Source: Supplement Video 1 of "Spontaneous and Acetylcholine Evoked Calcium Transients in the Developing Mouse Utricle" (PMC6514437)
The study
The authors excise the utricle, a balance organ of the inner ear, from mice of different ages and image intracellular calcium in its sensory epithelium, with and without the efferent transmitter acetylcholine and receptor blockers.

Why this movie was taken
It is the youngest age imaged, postnatal day 1, in the baseline condition with no drug applied. The mice are Gad2-G5-tdT: Gad2-Cre switches on the calcium sensor GCaMP5G (G5) and tdTomato in a subset of cells, mainly outside the striola; at this age the paper identifies the expressing cells as immature hair cells. One live confocal plane is shown. Blue is resting G5 fluorescence (the minimum at each pixel over the recording), so it mainly marks which cells express the sensor. Green is the G5 change, ΔF/F, reporting changes in calcium; the two are merged. tdTomato is not shown. Single panel; axes in µm, printed clock in seconds, 0 to 15 s, consistent with the stated 10 frames per second.

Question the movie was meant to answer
Does calcium change in hair cells of the newborn utricle without stimulation, and if so in which cells, where in the cell, and with what timing between cells?

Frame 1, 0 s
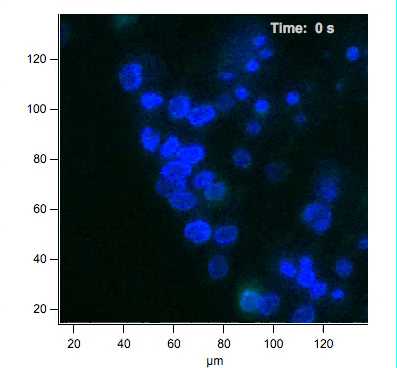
The utricle senses head tilt and linear acceleration through hair cells, each set among supporting cells. Deflecting the hair bundle opens transduction channels, the cell depolarizes, and calcium entering through voltage-gated channels drives glutamate release onto vestibular afferents. CaV1.3 carries most of this current in crista hair cells, but knockout work on newborn utricle left about half of it (PMC8694397), so other channels may share the job here. Efferent fibres from the brainstem modulate release with acetylcholine. On postnatal day 1 many hair cells are still differentiating and their synapses are being built. Immature cochlear inner hair cells fire bursts of calcium action potentials without stimulation (PMC6262317); here, with no drug applied, the test is whether utricular cells are active on their own.

The sensor marks a scattered subset of cells, identified in the study as immature hair cells, although this line can also label supporting cells (PMC8455828); the dark spaces between them are probably tissue that lacks it. Rounded bodies about 8–11 µm across lie beside smaller profiles, probably because one optical plane cuts cells at different heights. Some have a dimmer centre, consistent with sensor largely excluded from the nucleus.

Most cells are near their calcium minimum at this instant. One cell low in the field already has clearly raised calcium while its touching neighbour does not, and a cell at the edge of the main cluster is weakly elevated. Activity therefore looks cell-specific, but a single frame cannot show whether these signals are rising, falling or sustained.

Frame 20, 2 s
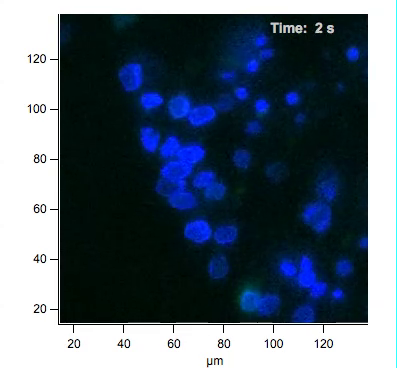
Hair cells are raising and clearing calcium independently, without stimulation. In the upper part of the main cluster, a cell that was at baseline begins to rise at about 1.3 s, reaches a small plateau within 0.2 s and is still elevated at 2 s, while the cell pressed against it stays near its minimum. The weakly active cell at the cluster's edge does the opposite: its calcium sinks gradually toward baseline, so at 0 s it was probably late in a transient. The cell low in the field keeps rising slightly until about 1.1 s, then loses some 40% of its elevation by 2 s, so its opening signal was a transient near its peak, not a steady plateau.

The new rise spreads across most of the cell's profile, with no visible wave crossing into its neighbour, which argues against strong calcium coupling between these two. A likely source is spontaneous depolarization opening voltage-gated channels such as CaV1.3, but release from internal stores could look the same. The slow falls probably reflect pumping and buffering: the published half-decay of G5 is about 0.15 s (PMC8455828), much shorter than these declines.

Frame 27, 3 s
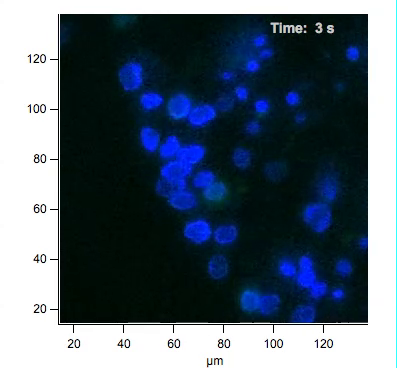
The hair cell at the cluster's edge, whose calcium had been sinking, now fires again, so a single cell can produce repeated spontaneous transients. It falls close to baseline by about 2.3 s, then climbs across nearly its whole profile over the next 0.3 s or so and is still rising slightly at the end. That rise is much quicker than its earlier decline, as expected if a brief calcium influx is followed by slower pumping and unbuffering. An action potential opening voltage-gated channels fits well, though store release remains possible. The faint signal around the cell is probably out-of-focus light from the rest of its body, not calcium in supporting cells.

The neighbour touching it stays at its minimum, again arguing against strong coupling. The active cell higher in the cluster eases only partway and just begins to turn upward in the last tenth of a second, before it has cleared its first small transient. It starts about 0.3 s after the cluster-edge cell and some 40 µm from it, with quiet cells between. The low-lying cell continues to lose calcium.

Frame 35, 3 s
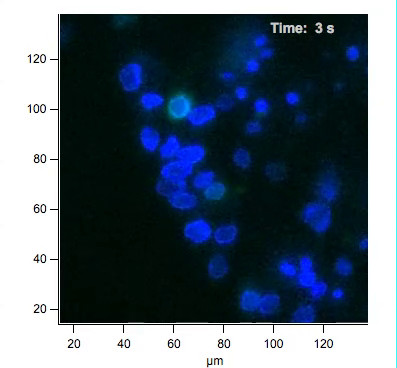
The upper hair cell of the main cluster now produces the largest transient so far, while its touching neighbour remains at its calcium minimum. Calcium rises steeply within 0.1–0.2 s, peaks about 0.3 s after it began, and has lost less than a fifth of its height by the end.

The G5 change is larger around the cell's rim, but the rim and centre climb together to within a single 0.1 s frame. Calcium therefore fills the whole optical section quickly. That is compatible with entry through plasma-membrane channels opened by a spike, followed by fast diffusion across a cell this small, but store release would look the same. The brighter rim by itself is weak evidence for membrane entry, because ΔF/F is enlarged wherever resting G5 is low, as at the cell's border.

The cluster-edge cell reaches its own peak near 3.0 s and then barely declines, and the low-lying cell continues losing calcium, so its long elevation is now clearing. Two cells are near their peaks as a third recovers; the two began about 0.3 s apart, and one close pairing cannot show shared timing.

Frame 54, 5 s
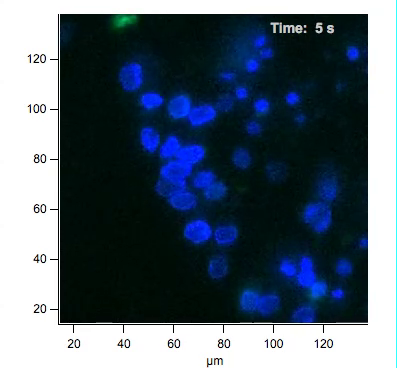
Spontaneous activity now appears in two more places while the earlier active cells recover. In the tight group low in the field, a small hair-cell profile that had been at its calcium minimum begins to rise around 3.8 s, is clearly elevated within about half a second, and is only partly recovered by 5 s. The profiles packed against it show no more than the faint halo expected from scattered light, so weak coupling also holds in this group. At the border of the imaged field, above the cluster, a profile near its minimum jumps within the last 0.3 s or so, probably another spike-driven influx. Its resting G5 signal is very low, which can inflate ΔF/F, and the field cuts it off, so its identity as a hair cell is less certain.

The upper cluster cell loses calcium steeply in the first second, then more slowly, with no refiring; a half-decay of about 0.9 s suits pumping and buffering. The cluster-edge cell falls close to baseline. The low-lying cell brightens slightly at its outer rim just after 4 s, possibly renewed entry. The onsets remain staggered, suggesting cell-autonomous triggers.

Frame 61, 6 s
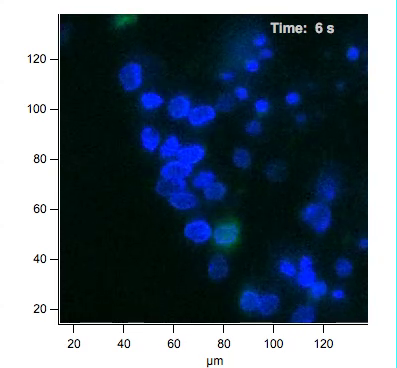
A further hair cell, at the lower end of the main cluster, now starts its own transient. This cell was near its calcium minimum at the start of the interval; its calcium then climbs over roughly the last 0.3 s and is still rising, while the hair cell immediately beside it stays at its minimum. The ramp is slower than the upper cell's abrupt jump. It could reflect several spikes summing in the slow sensor, a smaller CaV1.3 influx or release from stores, which calcium imaging alone cannot separate. The signal includes the cell's dim, probably nuclear, centre; the surrounding halo, strongest away from the neighbour, is probably out-of-focus light from the same cell.

Meanwhile the upper cluster cell returns close to baseline, and the small profile in the low group and the upper-edge profile both lose calcium gradually. Recovery in these cells as another begins to fire again favours independent triggers over a shared signal.

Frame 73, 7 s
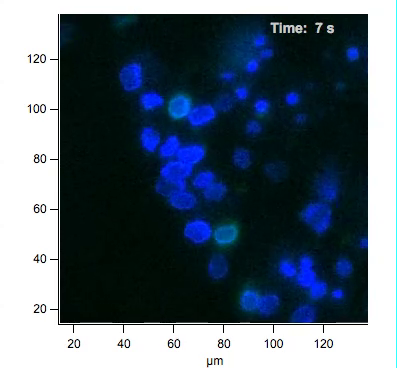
The upper cluster hair cell fires again about 3.8 s after its large transient, so it has recovered enough to repeat its excitation without stimulation. It sits close to baseline until about 6.5 s, then its calcium jumps within roughly 0.2 s, larger around its rim but with the centre rising in almost the same frames, and by 7 s has eased only slightly. An abrupt, repeatable jump suits a spike opening voltage-gated channels, probably including CaV1.3; the bright rim adds little, since low resting G5 at the border and dim nuclear sensor could both accentuate it.

The cell at the lower end of the cluster peaks around 6.3–6.5 s, then slowly clears its calcium. The low-lying cell, partly recovered, rises again from about 6.1 s over a few tenths of a second and begins to decline, so its activity is renewed rather than one continuous plateau. Meanwhile the upper-edge profile recovers.

Three distant cells are now elevated together, but their rises are staggered by 0.3–0.4 s each and their touching neighbours stay near minimum. Independent firing with chance overlap fits better than local spread, though one overlap cannot exclude a shared influence.

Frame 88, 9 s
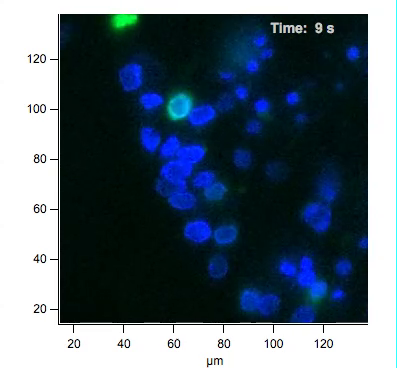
The upper cluster hair cell fires again a little under 2 s after its previous transient, before it has fully cleared that calcium. Its signal sinks slowly until about 8.2 s, jumps over 0.3 s well above the previous peak, slows briefly, and is climbing again at the end. This two-stage rise suggests a burst of spikes, each reopening voltage-gated channels on top of residual calcium, or one longer opening. Its intervals so far, about 1.3, 3.8 and 1.8 s, suggest an irregular intrinsic trigger.

The upper-edge profile surges between about 7.4 and 7.8 s and stays high for over a second, suggesting sustained or repeated entry, though display saturation could hide a decay. The small low-group cell rises modestly from about 7.3 s, over 100 µm away, holds, and begins to strengthen again after 8.5 s. The cluster-edge cell follows with small steps near 7.8 and 8.4 s, the second within about 0.1 s of the upper cell's jump. Touching neighbours stay quiet, so there is no local spread; the overlap of distant cells may be chance. The lower-end and low-lying cells recover.

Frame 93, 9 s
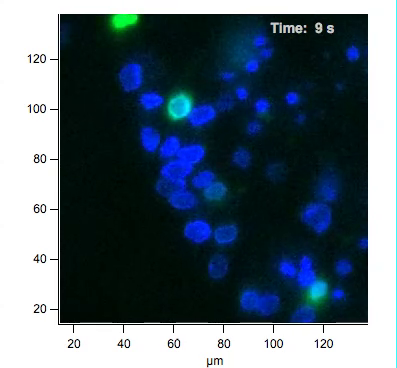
The small low-group hair cell takes in a second, larger load of calcium before clearing the first. It is already rising at the start of this half second and keeps climbing throughout, roughly doubling its signal to its strongest yet. A rise this prolonged suggests a train of spikes summing in G5, or sustained entry through voltage-gated channels, though store release could also add calcium. The glow below it is probably out-of-focus light from the same cell, because the profiles touching its other side stay close to their minimum.

The upper cluster cell also rises further in the first 0.2 s, its centre and rim together, and then holds, as expected when repeated entry balances clearance. The two cells lie about 90 µm apart; the upper one reaches its plateau while the low-group cell is still climbing, and the cells between them are mostly quiet, so there is no sign of a travelling signal. The cluster-edge cell adds a small step in the last 0.2 s. The upper-edge profile stays high, while the lower-end cell slowly clears its calcium.

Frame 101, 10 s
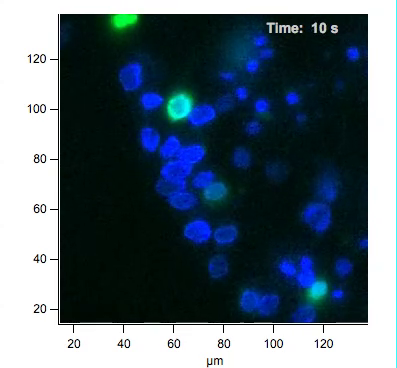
The upper cluster hair cell takes in yet another pulse of calcium, before clearing the previous one. Its signal eases by about a fifth until 9.8 s, then climbs past its previous peak within roughly 0.2 s and is still rising at the end. Slow clearance followed by a quick step fits spikes reopening voltage-gated channels, with each influx stacking on calcium not yet pumped out; store release could still contribute. The last three intervals between its main rises are about 3.8, 1.8 and 1.5 s, so the trigger I called irregular may instead be speeding up, perhaps because the cell is becoming more depolarized, though three intervals cannot establish a trend.

The cluster-edge cell, steady for most of the interval, also steps up from about 9.8 s, within about 0.1 s of the upper cell and some 40 µm from it. Near 8.4 s these two also rose almost together, so a shared input to both is worth testing, although the cells between them stay quiet. The small low-group cell peaks near 9.5 s and begins to lose calcium, and the lower-end cell is nearly back to baseline. The upper-edge profile remains high, probably saturated on the display. The upper cell's touching neighbour stays near its minimum, strengthening the case for weak coupling.

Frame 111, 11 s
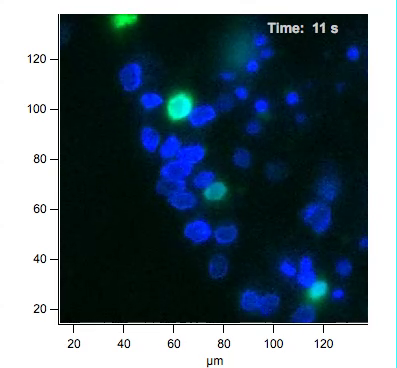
The upper cluster hair cell keeps its calcium high and adds another pulse near the end of the interval. Its signal finishes rising by about 10.2 s, eases slightly, then climbs again within about 0.1–0.2 s. This rise comes about 1 s after the last, so the shortening intervals now look more like real acceleration. Increasing depolarization that reopens voltage-gated channels more often could do this. Each influx would then arrive before pumps remove the last. The centre looks nearly as bright as the rim, but much of the rim is now at the display ceiling, so this need not mean calcium has evened out.

The cluster-edge cell now produces its own largest rise so far: its calcium climbs over about 0.6 s, peaks near 10.6 s and then barely falls, as expected from closely spaced inputs or slow store release. The small low-group cell loses calcium until about 10.3 s, then climbs back almost to its peak by 10.9 s, so it too has fresh entry. The upper-edge profile begins to fall from its plateau. A broad, blurred glow above the cluster strengthens slightly, probably from an active cell outside the focal plane. Touching neighbours remain near their minimum.

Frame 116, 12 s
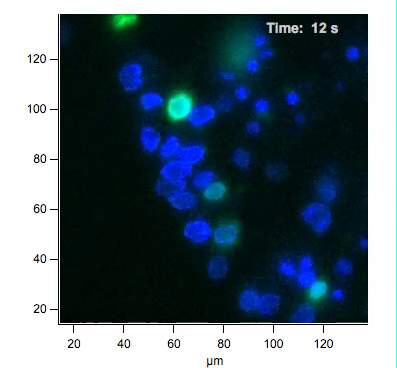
The hair cell at the lower end of the main cluster starts a second spontaneous transient, about 6 s after its first began, so it too can recover and repeat. Its calcium stays near minimum until about 11.3 s, then climbs over roughly 0.2–0.3 s and is still rising. The moderate ramp resembles its first, suggesting a reproducible cell-specific response, perhaps a few spikes opening CaV1.3 channels and summing in G5, though store release remains possible. The hair cell immediately beside it again stays at its minimum, so weak coupling holds for this pair on two occasions.

The upper cluster cell adds no new pulse and loses only a little calcium, so pumping and buffering slightly outpace entry. Its much shorter intervals suggest that each cell sets its own pace. The cluster-edge and small low-group cells also decline slightly, and the upper-edge profile keeps falling. The blurred glow above the cluster strengthens gradually, consistent with continuing activity out of focus.

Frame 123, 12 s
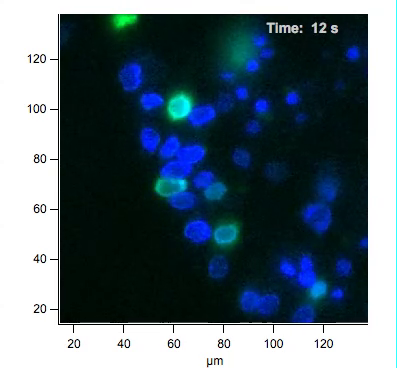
A previously silent hair cell, packed within the main cluster, now fires its first transient of the recording. Its calcium stays at minimum until about 12.0 s, then climbs steeply over the last 0.2–0.3 s. One end leads by under a tenth of a second and the rim and ends become brightest, but the centre rises in the same frames as most of the rim. Entry at the plasma membrane through channels opened by a spike fits this, as does store release; the dim, probably nuclear, centre and low resting G5 could exaggerate the rim and the ΔF/F. The cells pressed above and below it rise no more than scattered light would explain, so even here, with contact on both sides, there is no sign of spread.

The lower-end cell, about 30 µm away, peaks at about 11.9 s, just before this begins; its quiet neighbour makes direct relay unlikely, though one close pairing cannot exclude a shared influence. The upper cluster cell adds one more small pulse between about 11.5 and 11.7 s, some 0.7 s after its last, and then starts to lose calcium. The cluster-edge and small low-group cells keep clearing calcium. The upper-edge profile stops falling and strengthens a little, possibly renewed entry.

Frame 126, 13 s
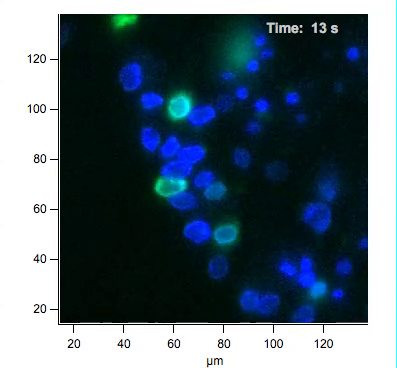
The newly active hair cell within the main cluster is still gaining calcium, so its rise lasts longer than the upper cell's abrupt jumps. It pauses for about a tenth of a second and then strengthens again over the next 0.2 s, at rim, ends and centre alike. This stepped rise suits a second influx, perhaps another closely spaced spike opening voltage-gated channels; store release could also prolong it. The cells pressed above and below show only the faint halo of its light, so even this larger signal does not visibly spread.

The other active cells mostly recover. The upper cluster cell fires no new pulse and loses over a tenth of its calcium signal, equally at rim and centre. Its acceleration has therefore stopped, at least for now, and looks more like a burst than a lasting change. The lower-end cell is past its peak and slowly declining, while the cluster-edge and small low-group cells clear only a little.

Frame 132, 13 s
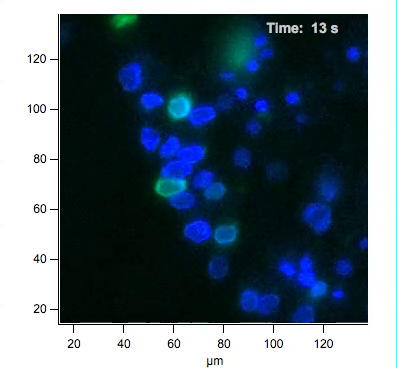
No hair cell starts a new transient over this roughly half second; the active ones are all clearing calcium, each from its own earlier event. The hair cell packed within the main cluster has passed its peak. Its rim dims faster than its centre, so the two become more alike. That is expected once entry slows or stops: calcium near the membrane is pumped out and buffered first, while the centre, probably nuclear, clears later. Its half-decay is near 0.9 s, several times the published 0.15 s for G5 (PMC8455828), so the cell's own clearance rather than the sensor probably sets this pace. The cells pressed against it stay near their minimum as its calcium falls, so there is no sign of delayed spread.

The upper cluster cell also declines smoothly at rim and centre, with no new pulse for well over a second, which fits a burst that has ended. The lower-end cell continues to recover, with a half-decay of about 1 s, and the upper-edge profile weakens, so its brief strengthening was not sustained. This shared decline probably reflects similar clearance in all of them, rather than a common inhibitory signal.

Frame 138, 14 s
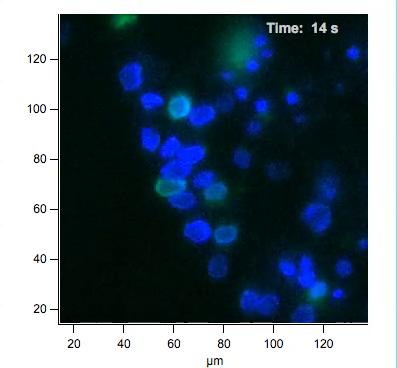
Two hair cells begin new calcium rises at the same moment, while the others keep recovering. The small low-group cell and the cluster-edge cell both stop falling and turn upward at about 13.5 s, within one 0.1 s frame of each other, and strengthen over the last 0.2–0.3 s, before either had cleared its earlier calcium. Both rises are still small, as expected at the start of influx through voltage-gated channels, though store release remains possible.

These two cells lie nearly 60 µm apart and also had small rises within about half a second of each other between 7 and 8.5 s. Such near-coincidences make a shared influence worth testing. Both cells fire often, however, the low-group cell rose alone near 4 s, the cluster-edge cell rose without it near 2.5 s, and the profiles touching them stay near minimum, so chance overlap remains plausible.

The upper cluster cell and the mid-cluster cell lose more calcium, the latter leaving its rim brighter than its centre. The lower-end cell and upper-edge profile also decline, without refiring, as pumping and buffering continue.

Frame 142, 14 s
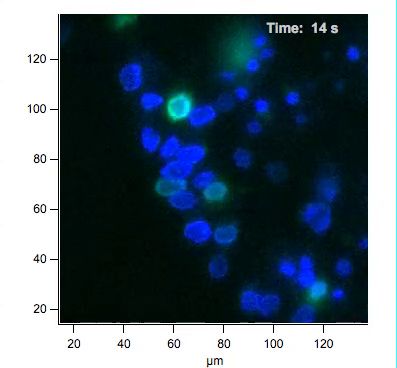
The upper cluster hair cell fires again after about 2 s of uninterrupted clearance, so its earlier burst ended in a pause rather than exhaustion. Its calcium is falling or flat until about 13.9–14.0 s, then rises steeply over the last 0.2 s, rim and centre together, and is still climbing, well short of its highest level, at the end. Spikes reopening voltage-gated channels would explain this, though store release remains possible. Its intervals shortened to under 1 s and then lengthened to about 2.5 s, which fits irregular bursting better than steady acceleration.

The small low-group cell keeps gaining calcium and the cluster-edge cell strengthens, both having started about 0.5 s earlier. The same three cells also had rises within a few tenths of a second around 8.3–8.6 s, and the upper and cluster-edge cells rose together near 9.8 s, so a weak shared influence deserves a proper correlation test. Chance remains plausible because all three fire often and their touching neighbours stay quiet. The mid-cluster and lower-end cells continue clearing calcium.

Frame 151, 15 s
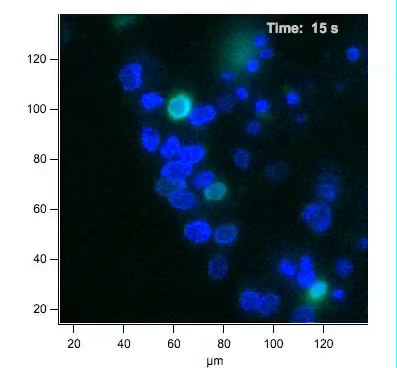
The small low-group hair cell takes in another pulse of calcium before clearing the last. It holds a moderate elevation for most of the interval, then climbs over the last 0.2–0.3 s and is still rising at the end, as expected if another spike reopens voltage-gated channels, though store release remains possible. It steps up alone: the upper cluster cell peaks early, near 14.3 s, and then eases, and the cluster-edge cell levels off near 14.5 s and begins to fall. This weakens the hint of a shared influence on the low-group cell, but leaves the repeated pairing of the upper and cluster-edge cells unexplained.

The mid-cluster cell clears most of its calcium, about 3 s after it began to fire. The lower-end cell nears baseline and the upper-edge profile fades.

Over the 15 s, six in-focus cells out of roughly forty labelled were active, several of them repeatedly, while touching neighbours stayed quiet. That favours spontaneous activity generated largely within each cell, with possible weak coordination between some distant ones; without blockers the movie cannot identify the calcium source.

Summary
Utricular hair cells turn bundle deflection into depolarization, calcium entry and glutamate release. In this newborn tissue, hair cells raise calcium repeatedly without a drug or applied stimulus. Six in-focus cells, out of roughly forty labelled, were active, along with a profile cut by the border of the field and a blurred source above the cluster. The low-lying cell was already elevated at 0 s, peaked near 1 s, cleared, rose again near 6.2 s and recovered. The upper cluster cell rose slightly at 1.3 s, fired strongly near 2.7 and 6.5 s, then stacked pulses from about 8.3 to 11.7 s, paused, and fired again at 14 s. The lower-end cell fired near 5.8 and 11.4 s, the mid-cluster cell once at 12 s. The cluster-edge and small low-group cells were repeatedly active. Rises took about 0.2–0.6 s, sometimes longer when steps merged, and in-focus cells lost half their signal in roughly 0.9–1.5 s. The border profile fell faster (about 0.5 s), and published G5 half-decay is about 0.15 s (PMC8455828), so the falls probably reflect pumping and buffering more than the sensor. Influx through spike-opened voltage-gated channels, CaV1.3 among them, would fit the rises.

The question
Yes: calcium changes spontaneously in some immature hair cells, and the movie shows this clearly. Where and when are answered partly. Active cells are scattered through the labelled tissue, and each signal fills most of the cell body, larger at the rim but rising there and at the centre within the same 0.1 s frame. Touching neighbours show no rise beyond scattered light and many onsets are staggered, so no wave is seen. This differs from newborn cochlea, where adjacent inner hair cells tend to be synchronized (PMC6262317). The frames at 0, 5, 10, 13 and 15 s show the active set changing. One plane and 15 s cannot exclude weak coordination, reveal synaptic or bundle calcium, or show that silent cells never fire. Cell identity rests on the paper, and the calcium source is untested; store release through muscarinic receptors is reported in some vestibular hair cells (PMC8455828).

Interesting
1. The upper cluster cell bursts, with intervals shortening from about 1.8 to 0.7 s, pauses and restarts, whereas the lower-end cell gives two moderate transients about 5.6 s apart. Cells may differ in maturity or in calcium and potassium currents. The difference is clear here, its cause a guess. Longer recordings with patch-clamp, CaV1.3 block and later maturity staining would test it.

2. The G5 change is larger at the rim than at the centre in the upper cluster and mid-cluster cells (10, 13 s), and the mid-cluster rim then fades faster than its centre. The rise itself shows no resolvable delay: the centre trails by 0.05 s or less, and slightly leads in the lower-end cell. Membrane entry with fast inward diffusion is possible, but confidence is low, because low resting signal at the border enlarges ΔF/F. Faster imaging, a nuclear-targeted sensor, and removing external calcium versus emptying stores would separate these.

3. The upper cluster and cluster-edge cells, about 37 µm apart, rose within 0.1–0.5 s of each other near 2.5, 8.3, 9.8 and 13.7 s; the overlap of their rises exceeded every time-shifted alignment of the two traces. It is the best of 21 pairs in a short recording, and each cell also fired without the other, so confidence is low to moderate. The small low-group cell joined near 8.5 and 13.5 s but rose alone at 3.8 and 14.8 s. A weak shared drive, such as extracellular potassium or common input, could explain this. Long recordings with time-shuffled controls, then purinergic and cholinergic block, would test it.

